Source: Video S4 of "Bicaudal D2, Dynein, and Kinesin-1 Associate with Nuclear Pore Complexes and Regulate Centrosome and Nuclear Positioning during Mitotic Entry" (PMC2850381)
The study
The authors use cultured human cells (HeLa and U2OS) to test how an adaptor protein, BICD2, and microtubule motors act on the nucleus and centrosomes in G2 and prophase. They deplete proteins by siRNA, or block them by microinjection, and film or stain the cells.

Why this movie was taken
It is the control for a companion movie of dynein-depleted U2OS cells. It shows control U2OS cells stably expressing mCherry-α-tubulin, which labels microtubules; the caption places the cells in prophase. Single greyscale panel, brighter meaning more tubulin; there is no separate DNA or centrosome marker. The paper takes entry of mCherry-α-tubulin into the nucleus as the sign of nuclear envelope breakdown. Frames are 5 min apart; the caption gives 1 h 50 min in total (22 frames at this interval span 105 min). No clock or scale bar is visible in the first and last frames. U2OS live imaging used a 40× objective and z-stacks with 2 µm steps; how the stacks were displayed here is not stated.

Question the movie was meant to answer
In control cells, where are the centrosomes relative to each other and to the nucleus over time as cells approach mitosis, and does the nucleus change position?

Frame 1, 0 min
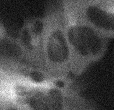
These U2OS cells keep mCherry-α-tubulin in the cytoplasm, as microtubules and as free subunits. An intact nuclear envelope excludes tubulin, so the nuclei stand out as dark ovals, including one in the central cell and a larger one in the neighbour pressed against it. In animal cells generally, the duplicated centrosomes separate along the nuclear surface before mitosis, so that a bipolar spindle can form once the envelope breaks down. Dynein is a minus-end-directed motor. When anchored at the nuclear envelope, it can pull nucleus and centrosomes toward each other, while kinesins can push or pull them apart. This control keeps dynein, and so sets the normal centrosome spacing and nuclear position against which depleted cells will be judged.

At this moment the nuclei still exclude tubulin, so no cell here has visibly passed envelope breakdown. The central nucleus has a faintly brighter patch, more likely cytoplasm above or below it than a leak, since the rest stays dark. I see no convincing pair of tubulin-rich asters and no spindle. The centrosomes probably still nucleate too few microtubules to rise above this diffuse signal, so neither their spacing nor an exact stage can be read yet. The brighter cytoplasm of the adjoining cells may simply reflect higher expression or greater thickness.

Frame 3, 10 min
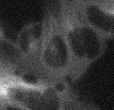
The cells remain before envelope breakdown: both main nuclei still exclude tubulin, with no rise in signal inside. The central nucleus has moved toward the bright adjoining cells. A tubulin-rich patch in the cytoplasm on its other side and nearby gaps between cells shift the same general way, while the far neighbour's nucleus hardly moves. This is probably cells changing shape or crawling within the crowded group, so it is not evidence of motors pulling this nucleus toward its centrosomes.

The faint patch over the central nucleus travels with it. That makes passively overlying cytoplasm less likely than I first suggested; it may be a fold in the envelope or microtubules held at its surface. The larger nucleus keeps a compact tubulin concentration against one edge, a plausible centrosomal region from which microtubules grow. I cannot resolve two asters there, so centrosome separation remains unreadable. At the group's margin, a thin tubulin-containing rim now curves around dark spaces, probably a remodelling cell edge.

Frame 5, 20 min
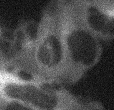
The central nucleus now appears crossed lengthwise by a tubulin-containing band, running from the brighter spot over its upper half toward its lower pole. The band was only a patch at 10 min and lengthened through both intervals, which favours microtubules lying on the nuclear surface or in an envelope groove over loose cytoplasm. In other cultured cells, prophase microtubules and dynein pull the envelope into folds near the centrosomes. The spot could be a centrosome beside such a fold, but I cannot confirm this, nor see a second one.

The envelope still holds: the nucleus stays dark on one side of the band, and the slightly brighter other side is probably overlying cytoplasm. This nucleus keeps moving away from its larger neighbour, but the nearby cytoplasmic patch and intercellular gap shift with it, so crowding or crawling remains the simpler cause. The larger nucleus moves modestly too, while the tubulin concentration at its edge spreads into the cytoplasm between the nuclei, weakening my reading of it as a centrosomal site.

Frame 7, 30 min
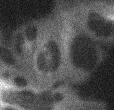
The central cell is probably starting to separate its two centrosomes. A tubulin-rich cleft now enters the nucleus from its upper pole and ends near its centre, leaving two dark lobes joined below. The spot over this nucleus held at about a third of the nuclear length through 25 min, when it looked like a tight doublet. Now two equally faint spots lie about a quarter of the nuclear length apart, one near the cleft's mouth and one halfway along the nucleus, which itself barely changes size.

In other U2OS cells, centrosomes mostly sit underneath the flat nucleus before breakdown, and one of the pair travels farther than the other (PMC7262599). A pair parting on the nuclear surface therefore fits better than a fixed interphase-style lobe, although both spots are weak enough that I hold this as probable. Microtubules and dynein may also be drawing the envelope inward around them. I cannot separate such a groove from tubulin lying above or below the nucleus.

Both lobes still exclude tubulin, so the envelope is intact. Both nuclei and several gaps between cells shift together, pointing to group movement or stage drift, not motor-driven nuclear positioning.

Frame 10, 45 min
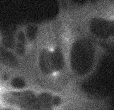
The central cell's two centrosomes have separated to opposite ends of the nucleus, as expected in prophase before a bipolar spindle forms. The pair was about half a nuclear length apart at 35 min, nearly three-quarters at 40 min and almost the full length now. Most of the travel was by one centrosome, which ran from mid-nucleus at 30 min to near the lower end by 40 min. Its partner stayed on the upper flank, brightened there, then shifted to the upper end. Kinesin-5 pushing antiparallel microtubules apart probably helps drive separation, while envelope-bound dynein may keep both centrosomes against the nucleus. This movie cannot distinguish those forces.

Both spots brighten sharply in the last 5 min, by roughly three-quarters above their surroundings, and faint microtubules fan out from the lower one. This fits centrosome maturation, in which recruited γ-tubulin increases nucleation. The asters now sit in notches at the nuclear ends, but the nucleus still excludes tubulin, so the envelope appears intact. The upper cleft closed behind the moving centrosome, so the tubulin there probably belonged to its passage over the nuclear surface, not to a lasting fold. The nucleus stays between the centrosomes; its small downward shift is shared by its neighbour.

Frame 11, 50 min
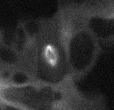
The central cell has broken down its nuclear envelope and entered prometaphase. mCherry-α-tubulin now occupies the region that excluded it 5 min ago, and microtubules arch between the two centrosomes as a small bipolar spindle. The less bright core is probably where chromosomes crowd out microtubules, though DNA is unlabelled. The neighbour's nucleus stays dark, so this entry is specific to the dividing cell.

The centrosomes keep roughly the same axis but lie a third to nearly a half closer together, the lower one moving inward more. With the nucleus no longer between them, inward forces, perhaps from minus-end motors crosslinking microtubules, may outweigh kinesin-5 pushing; tilt of the spindle could contribute. The surrounding cytoplasm has become dimmer than its neighbours. Free tubulin is probably being drawn into the spindle and diluted into the former nuclear volume, which is known to lower cytoplasmic tubulin and hasten loss of interphase microtubules (PMC5778756). A rounded lower border fits mitotic rounding.

This control therefore had its centrosomes on opposite sides of the nucleus, close against it, in the last frame before breakdown.

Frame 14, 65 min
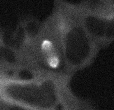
The central cell has entered anaphase. Its spindle, compact and filled with microtubules at 55 and 60 min, has split by 65 min into two tubulin-rich half-spindles joined by a fainter bridge. The poles lie roughly three-quarters farther apart than at 60 min. Onset probably followed loss of sister-chromatid cohesion, which I cannot see because DNA is unlabelled. The elongation fits anaphase B, with midzone microtubules sliding apart and perhaps cortical dynein pulling on the poles.

Before this, the spindle shortened slightly and its less bright core filled, as microtubules presumably captured and aligned the chromosomes. The length then stayed nearly constant, as if inward and outward forces were balanced, while the axis turned by some 25° over 10 min. As the spindle elongated, the axis swung about 30° the other way, perhaps through unequal cortical pulling on the poles. Envelope breakdown to anaphase took roughly 10 to 20 min, so centrosomes that separated in prophase led quickly to a bipolar division.

The cell's lower border drew closer to the spindle, consistent with rounding. I see no clear cleavage furrow, and the neighbour's nucleus still excludes tubulin.

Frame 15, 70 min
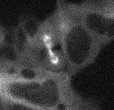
The central cell has progressed to late anaphase or telophase and is probably dividing its cytoplasm. The broad, faint bridge of 65 min has become a narrow, bright bundle of microtubules between the half-spindles. In dividing animal cells, PRC1 and kinesins bundle overlapping midzone microtubules, and centralspindlin there helps activate RhoA, which drives the actomyosin ring. A new dark notch beside the bundle, nearly as dark as cell-free space, with a dimmer patch opposite, suggests a furrow squeezing the bundle from both sides. The membrane is unlabelled, so I cannot tell whether ingression is complete.

Pole separation barely changed, so elongation slowed over this interval, which went mainly into midzone compaction. The half-spindles have narrowed, probably as polar microtubules disassemble. The whole array also shifted along its axis, more than the neighbour's nucleus did, perhaps through uneven cortical pulling or cell-shape change. I see no daughter nuclei excluding tubulin yet.

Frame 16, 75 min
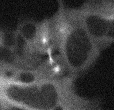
The central cell is in telophase with cytokinesis well advanced, and its spindle has come apart into two polar asters and a separate midzone bundle. At 70 min microtubules ran continuously from pole to pole. Now each pole is a compact tubulin-rich spot, and the stretches between poles and bundle have dimmed to near cytoplasmic level, so the half-spindle microtubules have largely disassembled. Falling Cdk1 activity probably drives this, while PRC1-type crosslinkers would protect the overlapping midzone microtubules.

The bundle is thinnest between dark notches, now clear on both sides, supporting the two-sided furrow suggested at 70 min. The pinched bundle resembles a forming midbody, but abscission cannot be judged.

The poles are about a quarter farther apart, so separation has resumed after its near pause from 65 to 70 min. With the half-spindles largely gone, astral pulling or the daughters moving apart may contribute more than midzone sliding. The lower pole moved more, even allowing for the downward shift shared by neighbouring cells. The dim stretches could hold chromatin, but no tubulin-excluding daughter nuclei are evident.

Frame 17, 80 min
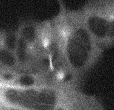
The central cell is in late telophase, and its midzone has compacted into a midbody-like bundle. At 75 min the bundle was pinched at its middle and flared toward the poles; now it is a thin rod of nearly even width and similar length. Furrow closure and continued crosslinking probably squeeze it into this shape. The last faint link toward the lower pole is gone, so half-spindle disassembly looks almost complete.

The poles have moved roughly another seventh apart, without a longer bundle between them. Midzone sliding alone therefore explains this poorly; astral pulling or daughter cells moving apart is likelier. The lower pole has also moved sideways off the bundle's axis, supporting that uncoupling.

The asters look broader and less sharply peaked, perhaps as centrosomes lose mitotic γ-tubulin, though focus could contribute. The notches are fainter, possibly because the daughters are spreading against each other. I cannot judge abscission, and no daughter nucleus clearly excludes tubulin.

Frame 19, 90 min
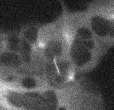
The upper daughter cell is probably rebuilding its nucleus and leaving mitosis. A tubulin-poor oval, only hinted at in the dim zone near the bundle at 80 and 85 min, now lies between its centrosome and the midbody-like bundle. This supports chromatin in the dim stretches at 75 min. The resealing envelope probably excludes tubulin again, aided by nuclear import and export, though packed chromatin could contribute. Darker patches around the bundle's other end may be the sister nucleus, but their outlines are unclear.

The centrosomes are about a fifth farther apart, mostly by 85 min, and have shifted to opposite sides of the bundle's axis. The upper one now sits beside its nucleus, suggesting repositioning by interphase microtubules and motors, or daughter rotation, rather than spindle elongation. The bundle is dimmer and slightly longer but uncut, so abscission is not evident.

The neighbour's nucleus is newly notched beside a tubulin-rich patch and faintly streaked, perhaps by envelope folds, yet still excludes tubulin.

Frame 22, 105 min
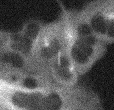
Both daughters are now returning to interphase with rebuilt nuclei. The lower daughter's nucleus, uncertain at 90 min, shows from 95 min as two tubulin-poor lobes and by 105 min as one elongated area with its centrosome alongside, bordered by a curved tubulin-rich rim. The lobe nearest the bundle could partly be a leftover furrow gap. The upper nucleus has become bilobed, with its centrosome in the notch, perhaps because microtubules and dynein hold the two together or because the reforming envelope wraps uneven chromatin.

The centrosomes have come about a fifth closer together as both moved back toward the sister cell, the lower one somewhat more. Their separation is no longer driven by spindle elongation; daughters re-spreading or rotating is likely. In other cultured cells, centrioles often travel along the new nuclear envelope during cytokinesis, and only occasionally reach the bridge (PMC2893098). Neither centrosome reaches the bundle here. Both asters have dimmed, fitting lost mitotic nucleation. The midbody-like bundle kinked, swung more upright, then shortened and faded, probably through microtubule loss and movement of the daughters. It shows no clear break, so abscission remains unseen.

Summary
MCherry-α-tubulin reports both microtubules and the nuclear barrier, because an intact envelope excludes tubulin. From 0 to 25 min the central cell's nucleus stayed dark, with a tubulin-rich spot held over it at about a third of its length, probably the centrosomes on or indenting the envelope. By 30 min two spots were parting, and by 45 min two bright asters sat at opposite nuclear ends, fitting centrosome separation and maturation. Kinesin-5 pushing and envelope-bound dynein probably contribute, but neither was tested here. The envelope broke down between 45 and 50 min, and a small bipolar spindle was present at 50 min. Anaphase began between 60 and 65 min, when the half-spindles separated. The midzone compacted by 70 min, and by 75 min it was pinched between two notches, suggesting a cleavage furrow. It became a midbody-like rod by 80 min. Tubulin-poor daughter nuclei reappeared from about 90 min and were evident by 105 min, each with a centrosome alongside. Abscission was not seen.

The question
The movie largely answers this. Centrosome position is clear just before mitosis: at 45 min the two centrosomes lie on opposite sides of the nucleus, in notches against it. Their spacing can be followed back to 30 min, when two faint spots were about a quarter of the nuclear length apart; it was about half at 35 min and nearly three-quarters at 40 min. One centrosome did most of the travelling, while its partner stayed on the upper flank before shifting to the upper end. Before 25 min a pair cannot be resolved, and the early spots are only probably centrosomes. The 50 min frame dates envelope breakdown. The nucleus did move, especially from 0 to 30 min, but neighbouring nuclei and gaps also shifted, so motor-driven repositioning is not shown. It remained between the centrosomes. In the companion movie of dynein-depleted cells, the centrosomes instead stay close together and away from a nucleus displaced toward the cell edge. That contrast supports a role for dynein, but this control alone does not show it.

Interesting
1. A tubulin-rich cleft over the nucleus closed behind the moving spot (25 to 45 min). A centrosome may deform the envelope as it migrates. Confidence is moderate, since overlying cytoplasm could look similar, and U2OS centrosomes often lie underneath the flat nucleus (PMC7262599). Lamin and centrin markers imaged in 3D, with acute dynein inhibition, would test it.

2. The centrosomes came a third to nearly a half closer together as the envelope broke down (45 to 50 min). The nucleus may act as a spacer, or inward motors may briefly outweigh kinesin-5. Confidence is moderate, because tilt could shorten the projected distance. Fast 3D centrosome tracking, with HSET or kinesin-5 inhibited, would separate these.

3. The centrosomes kept separating after the half-spindles disassembled, then partly reversed, and the upper one lay in a nuclear notch (75 to 105 min). Cell spreading or cortical pulling may reposition them, and attachment may shape the new nucleus. The movement is fairly certain, the causes are not. Membrane, chromatin and lamin markers, with cortical dynein or LINC complexes disrupted, would help.

